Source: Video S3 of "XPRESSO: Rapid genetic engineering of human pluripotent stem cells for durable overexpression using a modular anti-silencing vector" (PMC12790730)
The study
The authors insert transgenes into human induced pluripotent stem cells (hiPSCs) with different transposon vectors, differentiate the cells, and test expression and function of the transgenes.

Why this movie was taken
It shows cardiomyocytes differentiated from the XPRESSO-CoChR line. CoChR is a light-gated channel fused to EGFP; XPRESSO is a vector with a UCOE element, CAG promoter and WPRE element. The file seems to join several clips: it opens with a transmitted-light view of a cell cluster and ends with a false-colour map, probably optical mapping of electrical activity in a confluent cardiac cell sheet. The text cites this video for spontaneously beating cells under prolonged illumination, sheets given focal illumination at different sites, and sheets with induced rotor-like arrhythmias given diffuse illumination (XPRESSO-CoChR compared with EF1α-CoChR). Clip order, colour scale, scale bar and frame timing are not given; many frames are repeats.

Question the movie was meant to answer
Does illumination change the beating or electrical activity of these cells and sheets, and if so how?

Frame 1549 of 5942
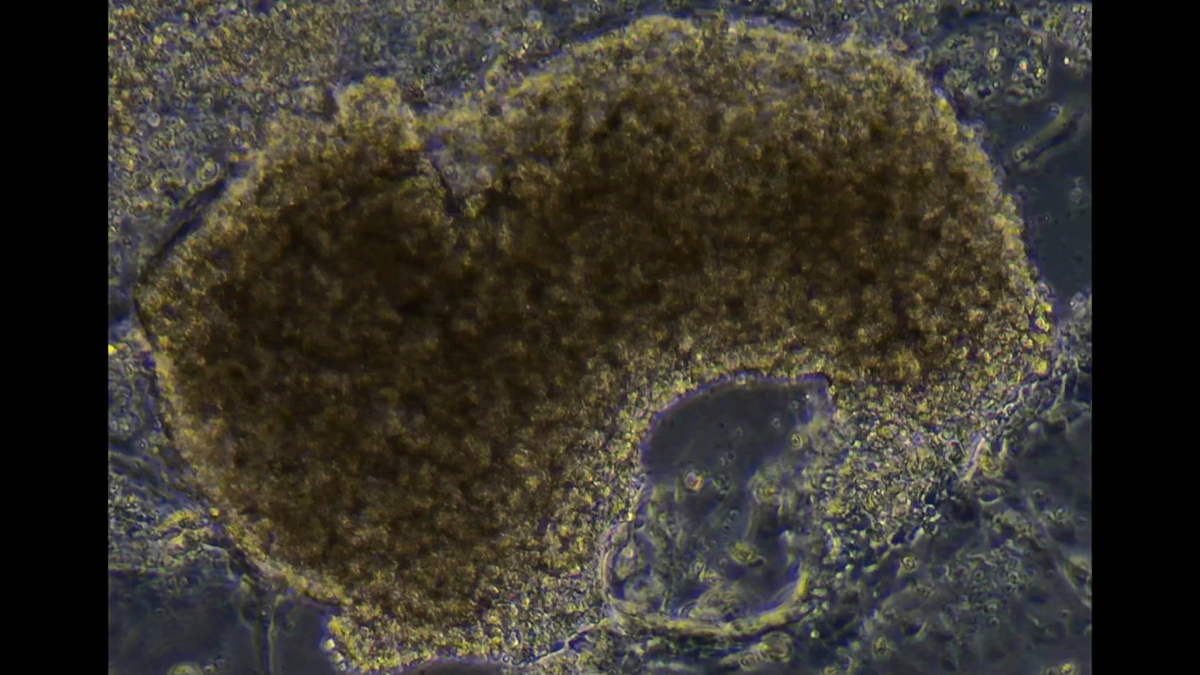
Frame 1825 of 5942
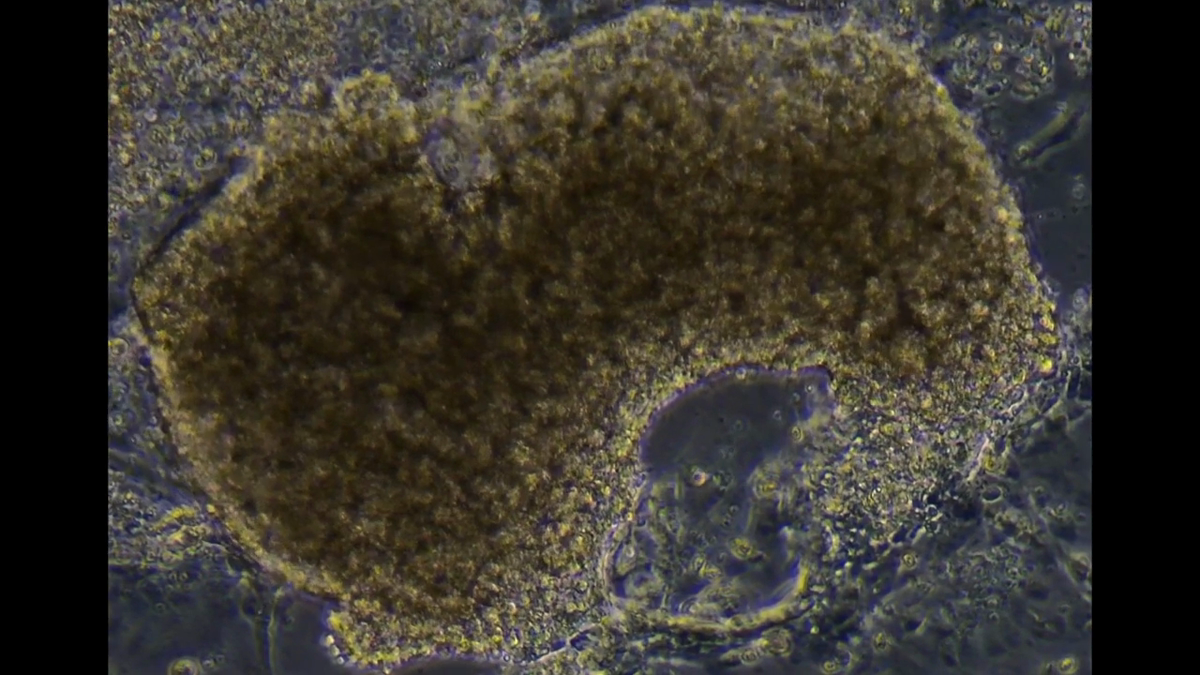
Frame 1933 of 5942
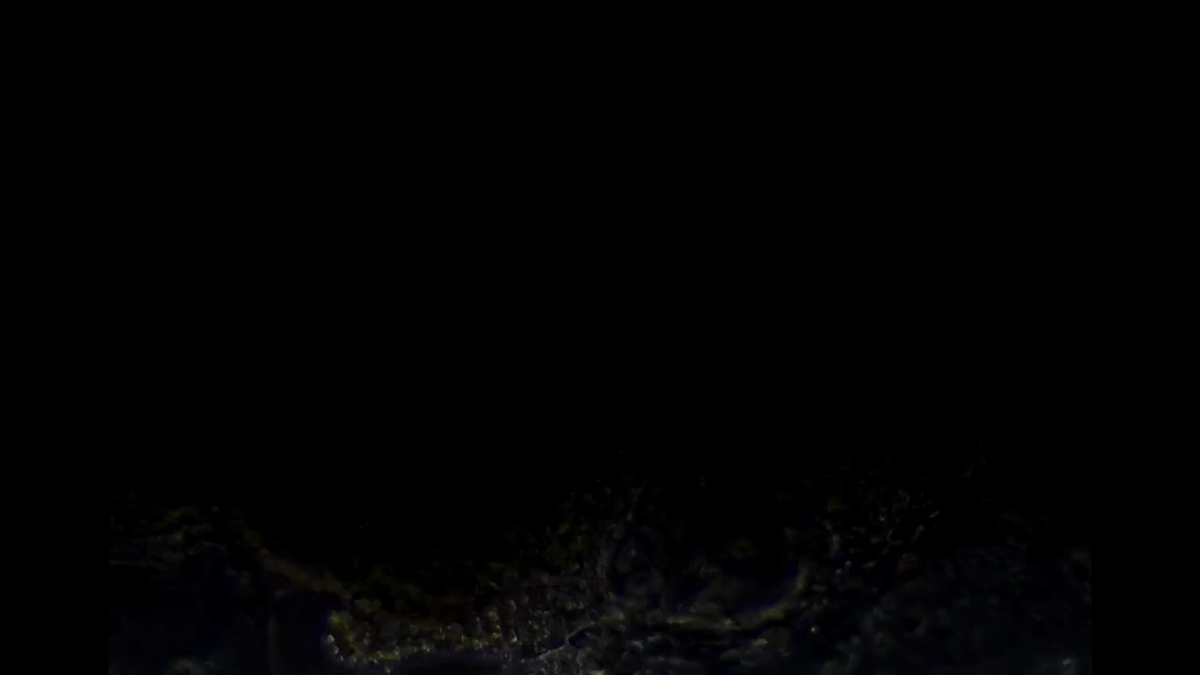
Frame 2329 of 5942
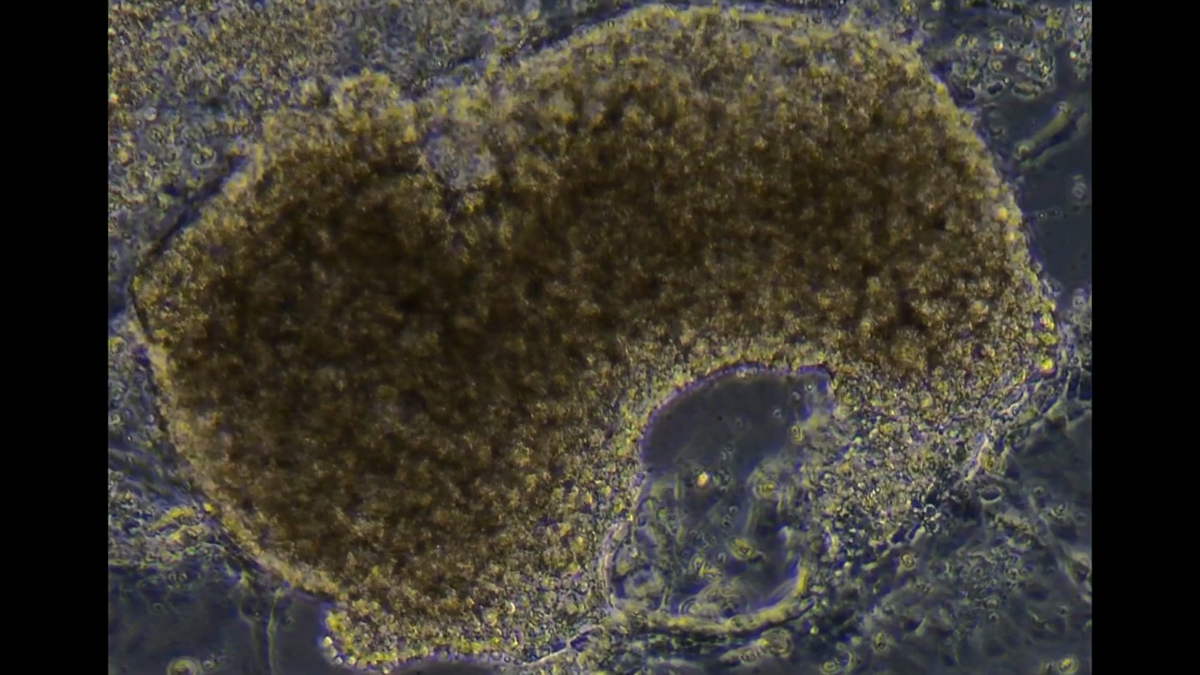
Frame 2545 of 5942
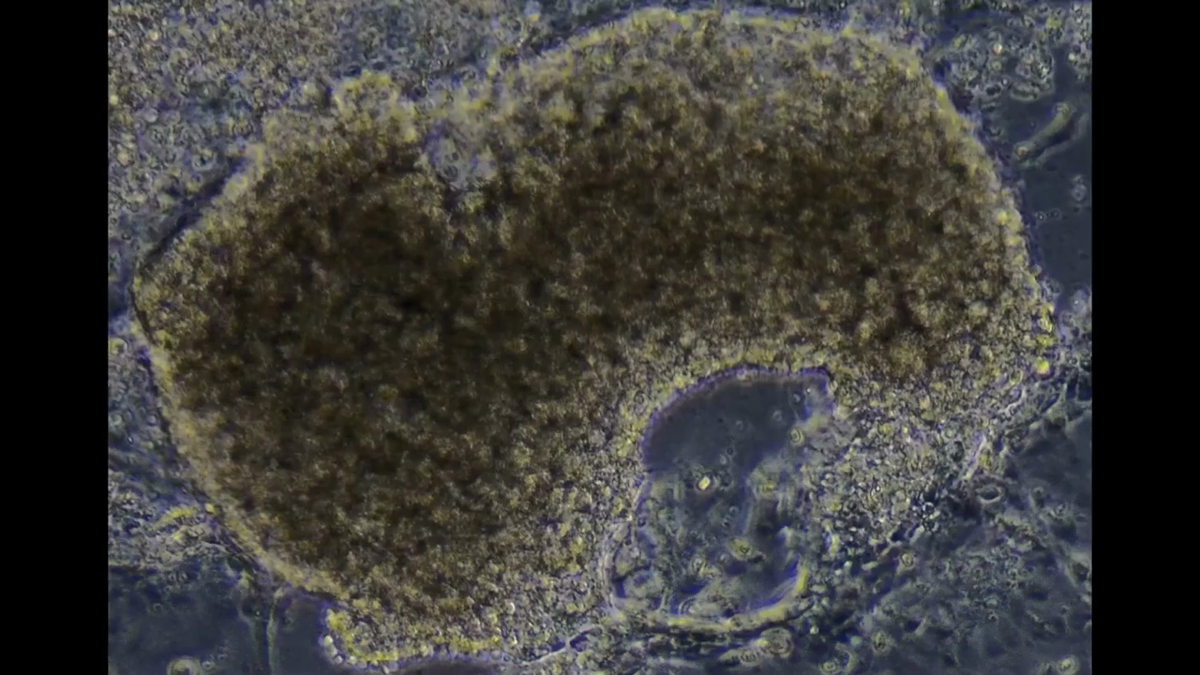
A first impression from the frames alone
Silencing light stops the beats but leaves the cluster contracted. In both exposures the arm's rim stayed drawn in and the notch stayed a narrow cleft for the whole lit period, about 80 to 90 and then 180 frames. An ordinary beat relaxes within about 40 frames. The tissue let go almost as soon as the light ended. The title card calls this silencing, yet the cells seem to be held in shortening rather than at rest. Inference: with CoChR open the membrane may sit at a plateau-like voltage where L-type window current, calcium entry through CoChR, or sodium-slowed calcium export keeps the sarcomeres engaged. If so, depolarizing silencing costs energy and calcium and is not equivalent to diastole. One cluster, two exposures, motion only.

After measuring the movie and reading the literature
Light-silenced heart cell cluster stays contracted
In one cluster of engineered heart cells, both long blue-light exposures that stopped the beating also triggered a contraction that was mostly held until the light went off, whereas a flat culture of the same line largely moved back toward its resting shape under long light.

The needed mechanism tests are missing: voltage, calcium and force were not recorded in this cluster, there is no EGFP-only long-light control, and the one flat culture of the same line goes against a general claim. What remains is a firm observation in one cluster, in 2 of 2 exposures and 5 of 5 tracked regions.

In that cluster, blue light stops beating by evoking a contraction and then keeping most of it. I scaled position from 0 (rest) to 1 (peak of a spontaneous beat). A beat stays near 1 for 30-40 frames and drops to 0.1-0.2 about 20 frames later. In the first exposure the top of the arm went from 0.27 before light to 0.97 and was 0.89 at the last lit frame. In the second it went from 0.08 to 0.95 and was 0.84 after 170 frames. At the last lit frames the five regions stood at 0.70-0.95; in the first clear frame after light they were at 0.14-0.38. Both contractions came earlier than the spontaneous rhythm predicted. The lobe beside the notch leaked most, and the left tip never reached a full beat.

Artefacts are unlikely. Fixed background moves about one pixel with the filter change, a lit frame in the pacing clip reads as relaxed, and lit frames creep, so they are not frozen.

The likely cause is a light-held plateau voltage. Figure 3C shows it in a cell of the earlier CoChR line, and XPRESSO currents are larger. For this cluster that is inference. Raised calcium, its route and any energy cost are untested. Fused rapid beats cannot be excluded between kept frames.

The flat XPRESSO culture behaved differently: displacement at light onset fell to 0.54, 0.32 and 0.25 at frames 4101, 4201 and 4301, and to 0.22 at the end, without beating. An anchored sheet may move little when all of it contracts, so this measure is less secure, but it bars the wider claim. The earlier line (mmc3) probably kept moving under light, though lit motion was small and noise contributes.

The paper calls this silencing and, in the text read, does not mention held contraction. The nearest opened work, PMC6304430, found only a short, low-amplitude contraction at the start of depolarising light; PMC8262308 shows the electrical clamp. New here is only the held shortening in one cluster, expected from known excitation-contraction coupling. Next step: voltage, calcium and force together, in clusters and sheets at matched light dose.

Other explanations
1. Filter, focus or wavelength shift, about 2%: background moves about 1 px, tissue 5-9 px in most regions, and lit frame 601 reads relaxed.
2. Frozen or spliced frames, about 1%: slow creep and a partly contracted first lit frame.
3. Fast fused re-firing (tetanus-like), about 10%: no ripple at 10-frame sampling, but ripple between kept frames could not be tested. Figure 3C shows a steady plateau, in another line.
4. Passive slow recoil after one twitch, about 3%: natural beats and light-off both release within 20-30 frames.
5. Heat or phototoxicity without CoChR, about 5%: release at light-off argues against harm. The earlier line's lit motion is only weak evidence (see rejected list), and intensities are unknown.

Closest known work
NEAREST OPENED: PMC6304430 (passages). GtACR1 light holds rabbit myocytes near -20 mV; sarcomere tracking shows a short, low-amplitude contraction at light onset, then inhibition. Same depolarising arrest with mechanics measured; there the contraction is brief, here held in a cluster.
PMC8262308 (passages): ChR2 light clamps hiPSC-CMs depolarised and stops action potentials reversibly; CoChR light prolongs sheet action potentials. Same electrical mechanism; no held shortening in the passages read.
PMC10730631 (passages): BiPOLES engineered heart tissue; light depolarises to -24 or -14 mV and stops contraction. Force was recorded, but the text read gives no baseline tone and I could not view the figure, so sustained tone there is not excluded.
PMC10636122 (passages): optical pacing only. PMC9245811: not in the open collection.
LEFT AS NEW: a held shortening under cation-channel silencing in one hiPSC-CM cluster. That prolonged depolarisation gives tonic tension (potassium contracture, long voltage-clamp steps) is established knowledge, not checked here.

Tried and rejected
Measurements against or weaker than the reading:
- Flat XPRESSO culture: long-light projection falls to 0.22; beat fields match the light-onset field only weakly (cosine at most 0.55), so this is not a calibrated contraction fraction; onset rms 2.15 px v beats about 4 px.
- Its short exposure falls from rms 2.00 to 1.37 px in 50 frames.
- Cluster decay during light: lobe bump to 0.70, top of arm to 0.84; left tip never above 0.83.
- mmc3 control is weak: lit motion is about +/-3 PC units v +/-10 unlit, residual rms 0.9-1.2 v 1.3-1.9 px. Beating there is probable, not proven, since image noise adds to it.
- Whole-frame correlation and displacement PCA were confounded by the change of imaging mode and replaced by displacement fields.
- Longer pause after longer light (about 120 v 200 frames) rests on two events; not claimed.
- The claim that silencing always leaves cells contracted was dropped.

